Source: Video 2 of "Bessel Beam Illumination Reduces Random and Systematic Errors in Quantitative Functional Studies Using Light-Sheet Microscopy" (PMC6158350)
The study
The authors image the brains of living zebrafish larvae with a thin sheet of laser light entering from the side, and compare two illumination beams, Gaussian and Bessel, for calcium imaging. Objects in the light path can cast shadows, and moving ones, such as blood cells, can change the signal over time.

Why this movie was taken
It is the raw Bessel-beam recording for an analysis of fluorescence fluctuations; a Gaussian recording is its counterpart. It shows one transverse plane (the paper's term) of a 5 dpf Tg(elavl3:H2B-GCaMP6s) larva. Neuronal nuclei carry the calcium sensor GCaMP6s (grey, brighter when calcium rises). For this analysis the anaesthetic tricaine (160 mg/l) was added to lower neuronal activity. Single panel; light travels horizontally across the image. Acquisition was at 44 Hz; playback timing and scale are not given.

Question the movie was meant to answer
How steady is the fluorescence over time under this illumination, and where and in what pattern does it vary, if at all?

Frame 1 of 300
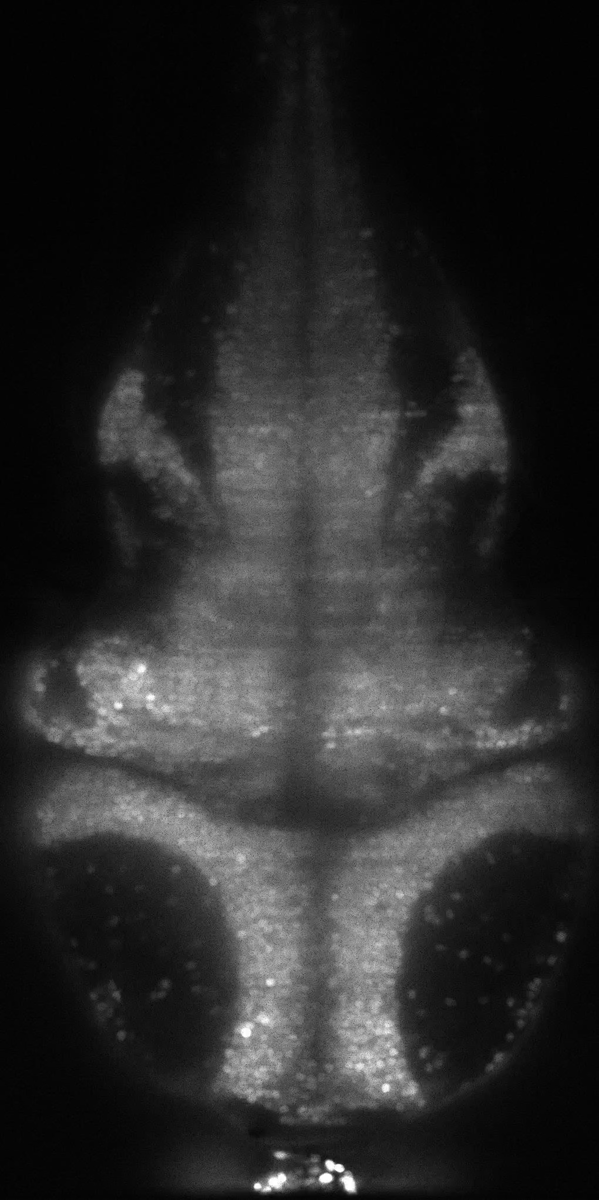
The brain of a 5-day-old zebrafish larva lies in one plane here, from the hindbrain, tapering toward the spinal cord, through the cerebellum to the paired optic tecta. Because H2B tethers GCaMP6s to chromatin, the sensor reports neuronal nuclei: they pack densely in the tectal periventricular layers beside the midline, while the tectal neuropil, made of axons and dendrites, stays dark except for scattered nuclei. A very bright cluster in front of the tecta is probably habenula or pineal.

When a neuron fires, calcium enters and reaches the nucleus, so its signal rises and then decays over seconds. Tricaine blocks voltage-gated sodium channels and should suppress much of this firing. The circulation may still run, and red cells crossing the sideways beam can absorb and deflect light, dimming or brightening neurons farther along its path. The test is whether signals vary cell by cell, as activity would, or together along the beam.

At this instant most nuclei share a moderate baseline, with a few much brighter ones in one side of the cerebellum and the anterior tectum; these may hold more calcium or simply more sensor. Faint streaks already cross the hindbrain along the light path, consistent with uneven illumination by tissue. One frame cannot show whether they move.

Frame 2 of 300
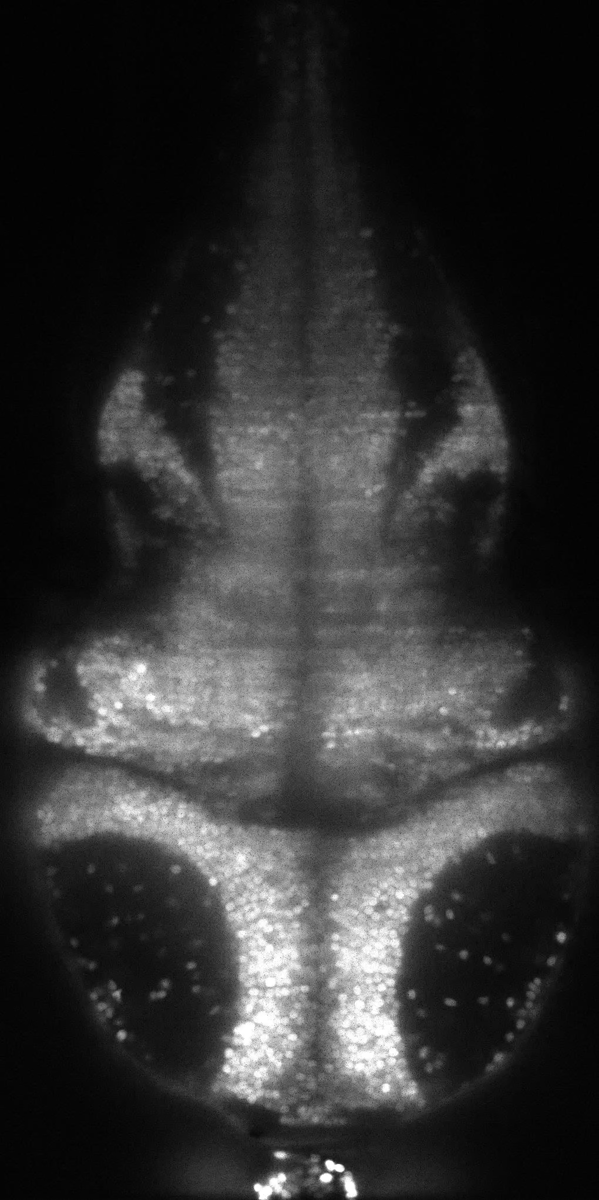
Tectal neurons on both sides now carry much more nuclear GCaMP6s signal, about 40% above frame 1 in the periventricular layers, and the nuclei scattered in the tectal neuropil gain at least as much. The rest of the brain brightens too, but less: cerebellar nuclei by roughly 18% and hindbrain nuclei by roughly 14%. The shared part could be more light reaching the tissue. The tectal excess is harder to explain that way, because nuclei on the same beam path gain by very different amounts while their outlines hold still. It fits a population calcium difference, so tricaine has probably not silenced these cells. In other larvae carrying this sensor, a similar dose left tectal and cerebellar activity without a significant fall (PMC11458748).

The excitation laser may be the trigger, since larvae see blue light and the tectum is the main target of retinal axons, but spontaneous activity remains possible. A nuclear sensor could hardly load this much calcium in one 44 Hz step of 23 ms, so frame 1 was probably captured some time before frame 2. The movie then shows two calcium states and not the rise between them.

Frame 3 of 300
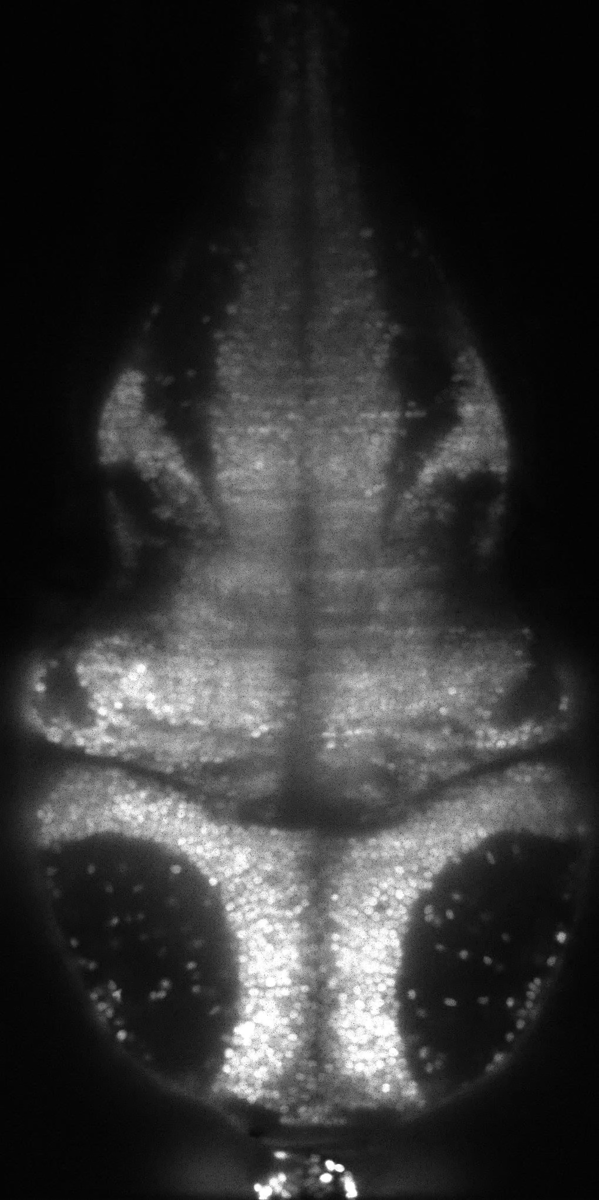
The brain brightens a little further as a whole. Nuclei in the tectal periventricular layers, the tectal neuropil, the cerebellum and the hindbrain each gain about 3–4%, so this step is not a tectal response still recruiting cells. A small increase in light reaching all the tissue explains it more simply than neurons in every region firing together.

The tectal calcium difference therefore lies almost entirely between the first two frames, and tectal neurons now hold it. Neurons already bright stay bright, as expected of a slow sensor: in other larvae, nuclear GCaMP6s takes about 3.5–4 seconds to decay (PMC8154985), which at 44 Hz would span about 150 frames or more. The brightest anterior tectal nuclei are close to the top of the display range, so some further rise there may be hidden. The hindbrain streaks keep their positions, as fixed structures in the light path would make them do.

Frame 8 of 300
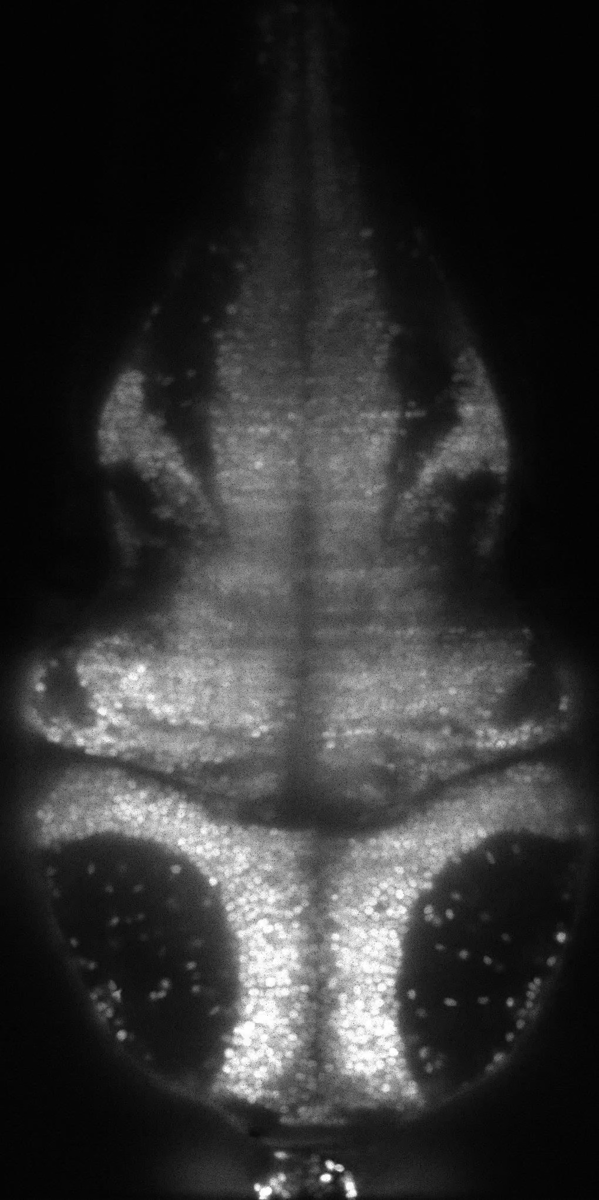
Tectal neurons hold nearly all of their raised signal, losing only about 2% while keeping the same pattern of bright and intermediate cells. The cerebellum, hindbrain and neuropil nuclei slip by slightly more, about 3–4%, so a slow loss has begun across the whole brain. A loss this widespread fits mild bleaching of the sensor or slightly weaker light better than calcium clearance confined to the tectum.

The exception is the cluster in front of the tecta, probably habenula or pineal, which drops by about a fifth in five frames. The rest of the brain does nothing comparable, so these cells are probably losing calcium, or bleaching unusually fast. If they include pineal photoreceptors, light could be lowering their calcium, but the frames do not identify them.

The hindbrain streaks stay put. No shadow from a passing blood cell can be picked out yet.

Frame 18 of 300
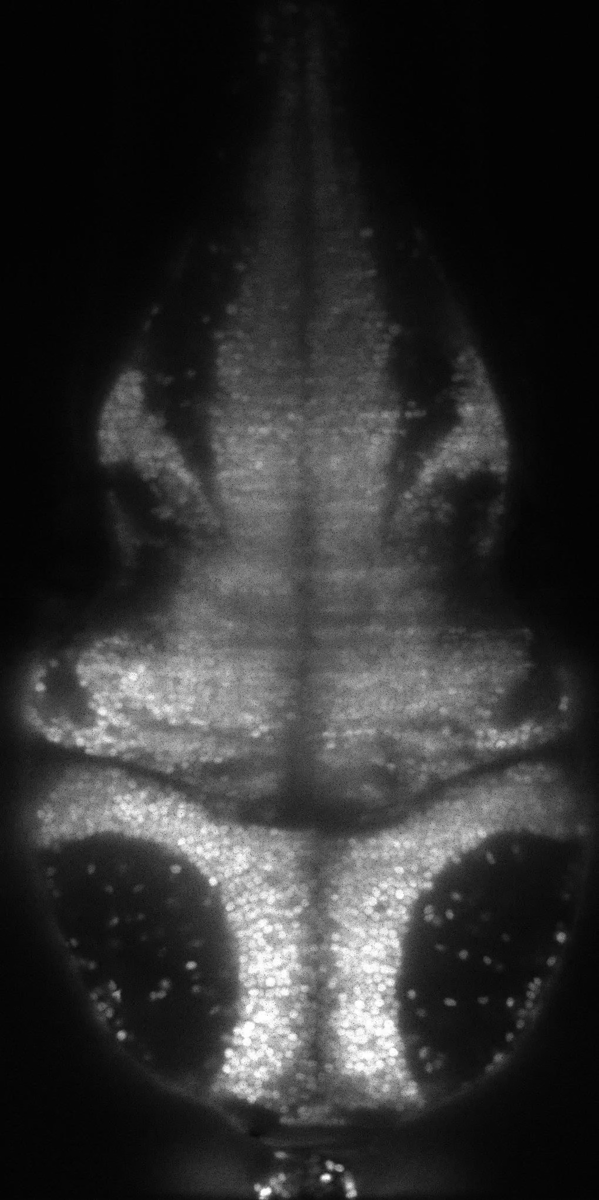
The signal keeps fading slowly across the whole brain. Tectal periventricular nuclei lose about 2%, hindbrain and cerebellar nuclei about 2–4%, and the neuropil nuclei about 6%. Because the tectum loses no more than the rest, the fade gives no sign of calcium being cleared from tectal neurons in particular. Mild bleaching or slightly weaker light would reach all of these cells, whatever their activity. The cluster in front of the tecta again falls far more, by about a quarter, and behaves as a separate population.

A faint, thin shadow probably crosses the middle tectum in this interval. A narrow line about 4% darker than its surroundings spans the periventricular layers and drifts steadily toward the head over successive frames. Neurons do not pass activity along as a straight line parallel to the beam at an even pace, whereas a blood cell moving along a vessel beside the beam would cast just such a moving shadow. It is too weak to notice by eye in single frames.

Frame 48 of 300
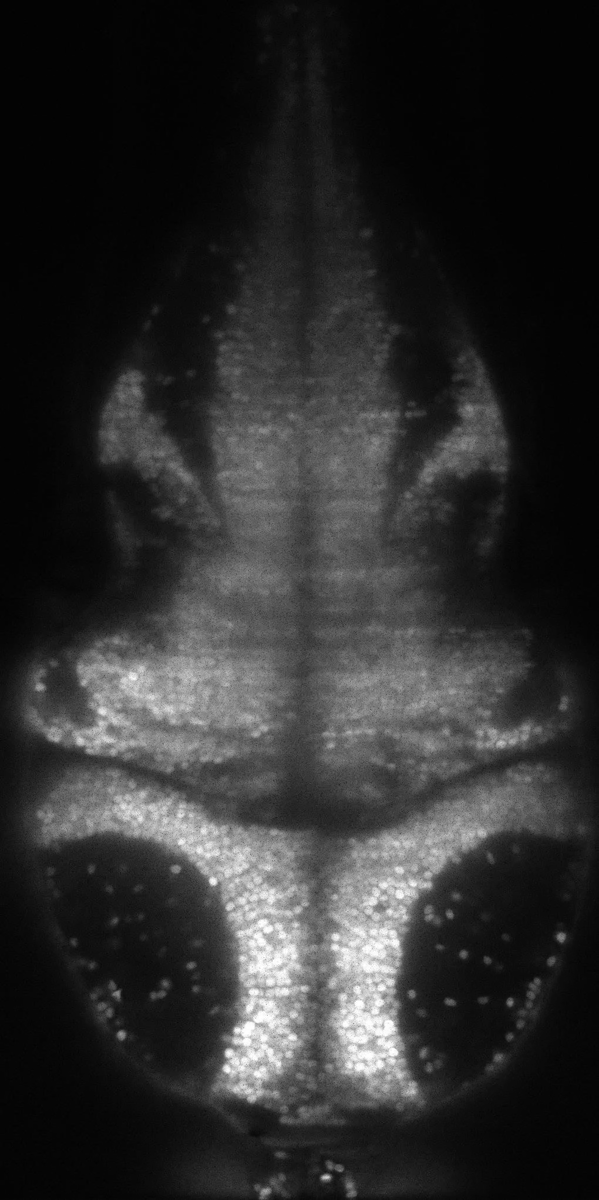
A broad shadow enters the hindbrain at the end of this interval. From frame 46 a dim band appears near the spinal cord, and by frame 48 it covers the middle of the hindbrain on both sides of the midline, where neurons lose about 7–9% of their signal. Neurons of different kinds dim together across the width of the brain, with their outlines unmoved, so the light is being weakened; a joint fall in calcium would have to be implausibly quick. Something is probably crossing the beam before it reaches the brain. The band is much wider than the thin line in the tectum, which makes a single blood cell inside the brain unlikely.

Before that, the whole brain fades by only another 1–2%, the tectum no more than the hindbrain. The cluster in front of the tecta loses a further third and has now lost most of its signal while its surroundings are nearly steady. Falling calcium could do this, and so could fast bleaching or a small shift in depth.

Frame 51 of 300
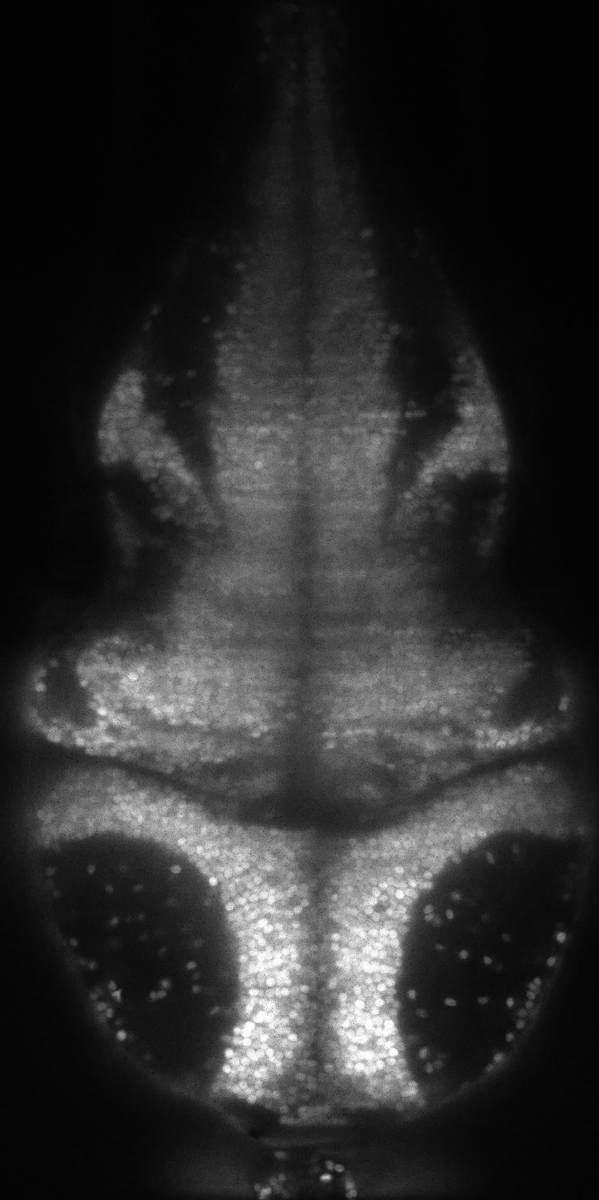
The broad shadow sweeps toward the head and reaches the back of the tectum. The hindbrain is dimmest at frame 49, by about 10%, and has regained roughly half its loss by frame 51. The cerebellum dims next, by up to 11% around frames 50–51, and by frame 51 the posterior tectum has lost about 12% on one side and 7% on the other. Each region dims and recovers in turn on both sides of the midline. The side with the brighter cerebellar cells leads and dims more at first, so the band is probably slightly tilted or that side lies nearer the obstacle.

The conspicuous cerebellar neuron that falls by about a fifth and recovers is one of many cells caught in this band. Calcium is not a plausible cause: nuclear GCaMP6s decays over seconds, and no known activity would switch off and restore hindbrain, cerebellum and tectum in strict order within a few frames. An object moving across the light path fits. It is not visible, so whether it is in the circulation or outside the larva is unknown.

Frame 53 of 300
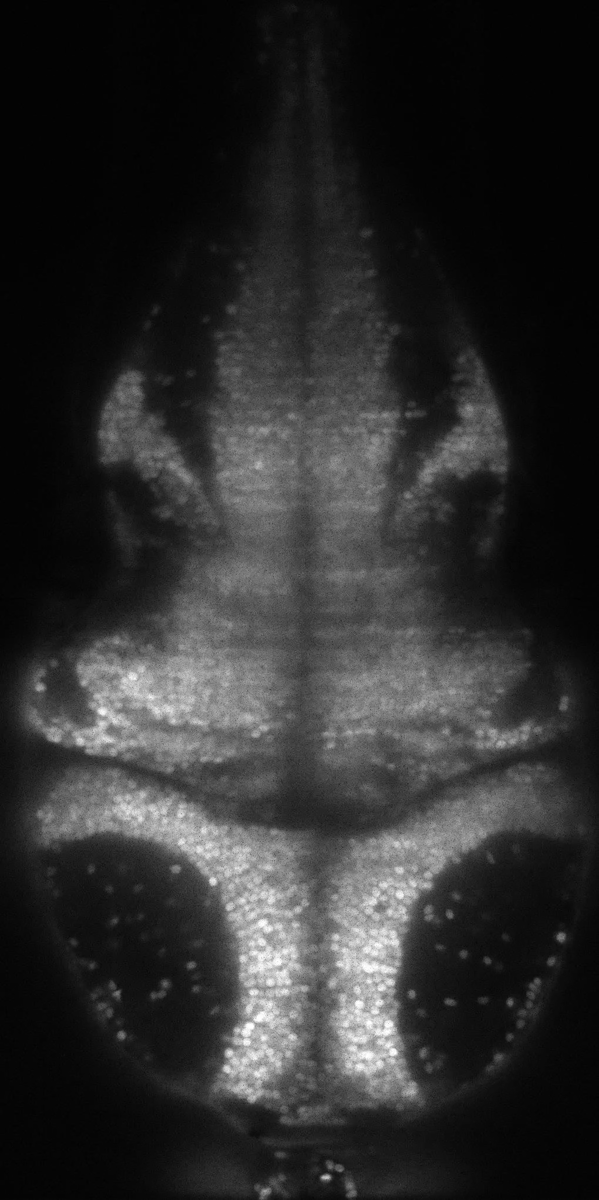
The shadow now lies over the tectum. Middle and anterior periventricular neurons dim by about 10% on both sides at frame 53, and the neuropil nuclei on the same light paths dim too, while the cerebellum and hindbrain regain most of the light they lost. Tectal neurons are therefore not clearing calcium faster here. They receive less light for a moment, with the same ranking of bright and dim cells kept underneath.

The order matters for reading any light-sheet recording: hindbrain, then cerebellum, then posterior, middle and anterior tectum, within about eight frames. Read in one region alone, this dip could be mistaken for a neural event. Its passage from region to region and its reach across the midline mark it as an illumination effect. The conspicuous cerebellar neuron holds its level, with no second dip.

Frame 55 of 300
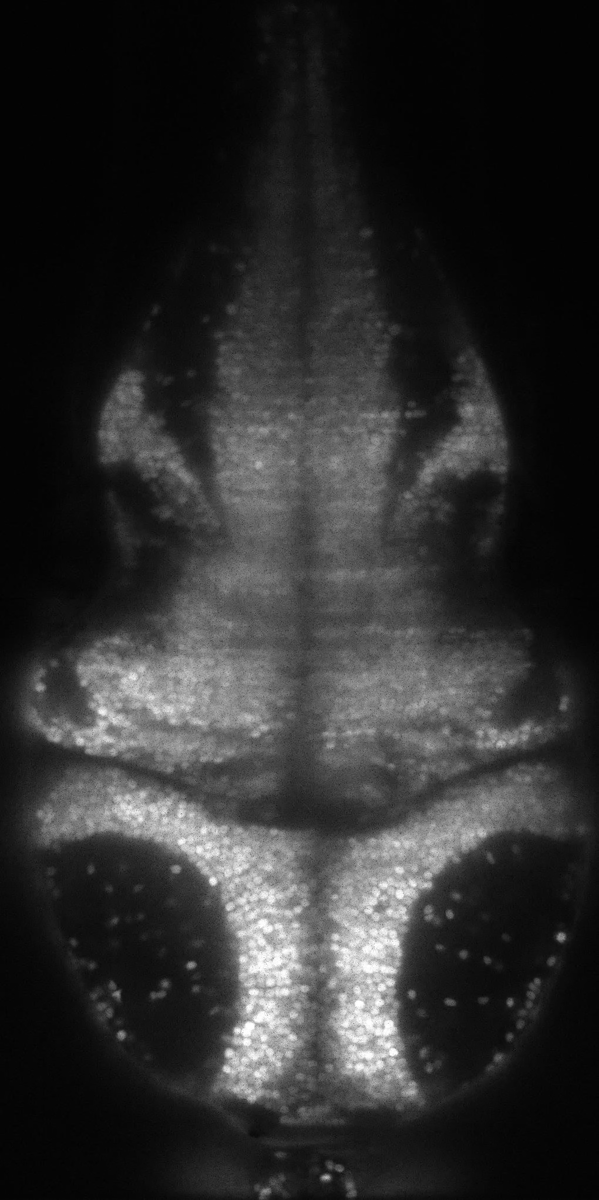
The shadow leaves the middle tectum, and light returns to its neurons. Middle periventricular nuclei regain most of their loss by frame 55 on both sides, with the neuropil nuclei on the same paths, while the most anterior tectal nuclei are still about 8–10% dimmer than before the shadow arrived. This posterior-to-anterior order continues the sweep seen in the hindbrain and cerebellum, and it ends at the level tectal neurons had before, not above it. The brightening is therefore restored illumination and not a second burst of firing.

That leaves the difference between frames 1 and 2 as the only large tectal calcium change so far. At 44 Hz the band would cross the brain in roughly a quarter of a second, much faster than the thin shadow that drifted through the tectum, and it covers many more cells. Debris or a larger object in the beam outside the brain is my best guess.

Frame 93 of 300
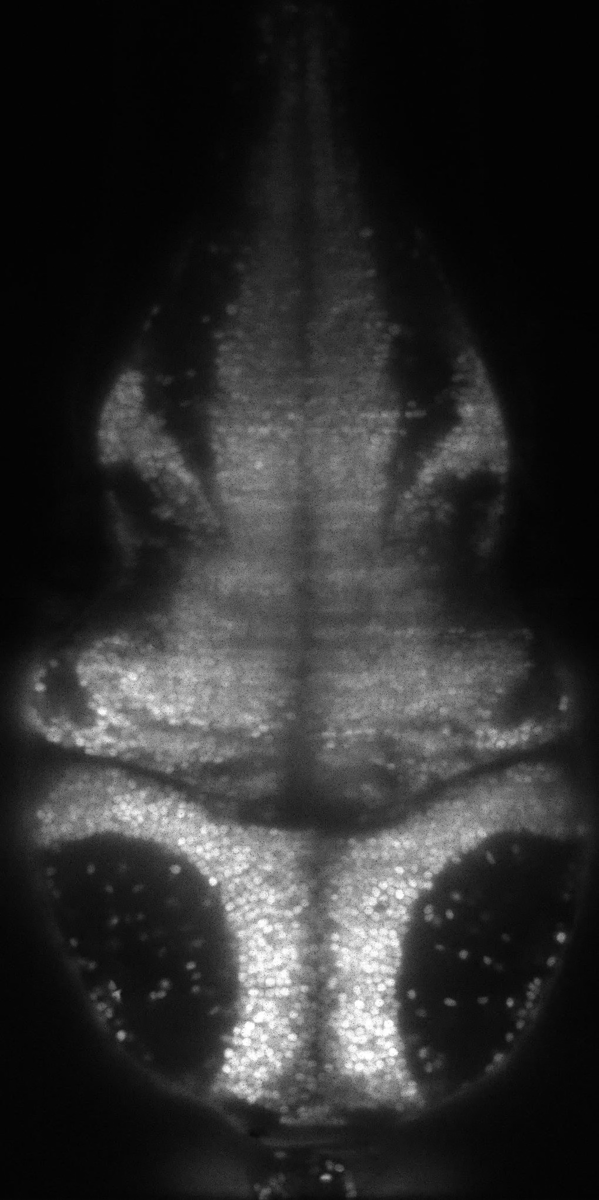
Light returns to the anterior tectum at the start of this interval as the shadow leaves, and tectal neurons then hold a steady level. They settle about 2% below where they were before the shadow, as do the cerebellum, hindbrain and neuropil nuclei, so nothing was added to tectal calcium. The pattern of bright and dim cells is unchanged.

Two weaker fluctuations run through this steady state. The whole brain brightens by about 2% roughly every eight frames and then sags. The size of the step varies between bands along the beam and is similar on the two sides, as a change in light would be. At 44 Hz it would repeat more than five times a second, faster than I would expect of a larval heart, so an instrument rhythm is likelier than a pulse. In the middle tectum another faint, thin shadow drifts toward the head between about frames 75 and 92, probably cast by a blood cell.

The cluster in front of the tecta keeps fading.

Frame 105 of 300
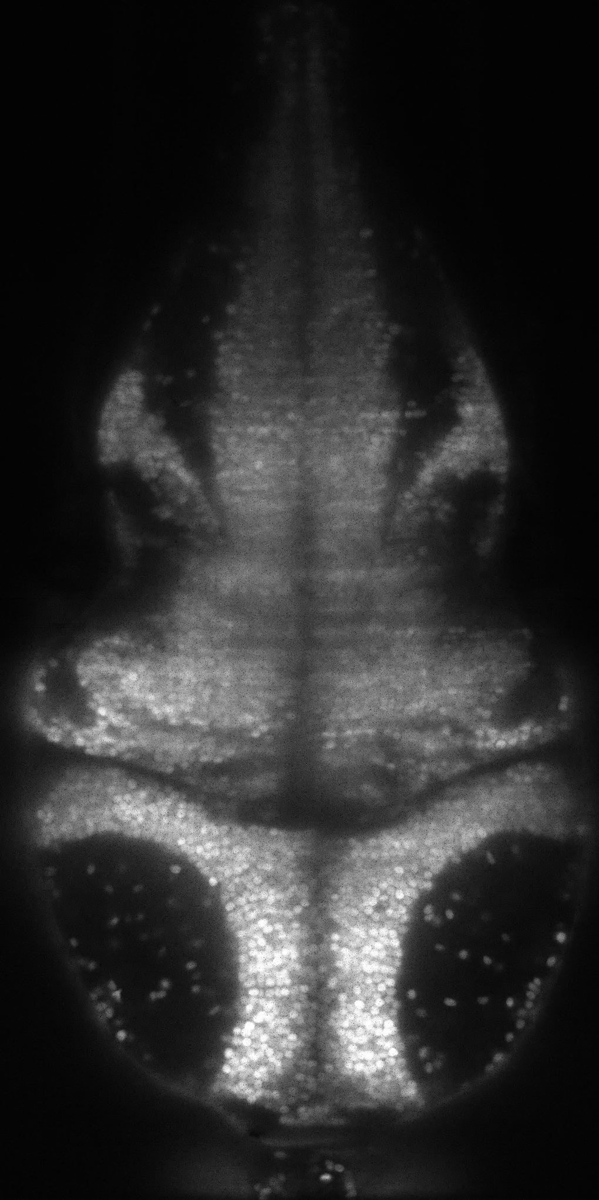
The neurons show no new calcium event. Tectal periventricular nuclei end about 2% lower, but hindbrain nuclei lose a similar amount and cerebellar nuclei about 4%, so the tectum is not clearing calcium on its own. The interval happens to begin just after one of the brain-wide brightening steps and to end in the sag after the next. The same cells remain brightest, and no group flares or drops out.

This shows how easily a shared change in light can imitate a slow decay if only the brightest tissue is watched. The hindbrain streaks keep their positions, so most of the uneven light still comes from fixed structures. Thin shadows in the middle tectum continue to drift toward the head, only a few per cent deep, and no broad band returns.

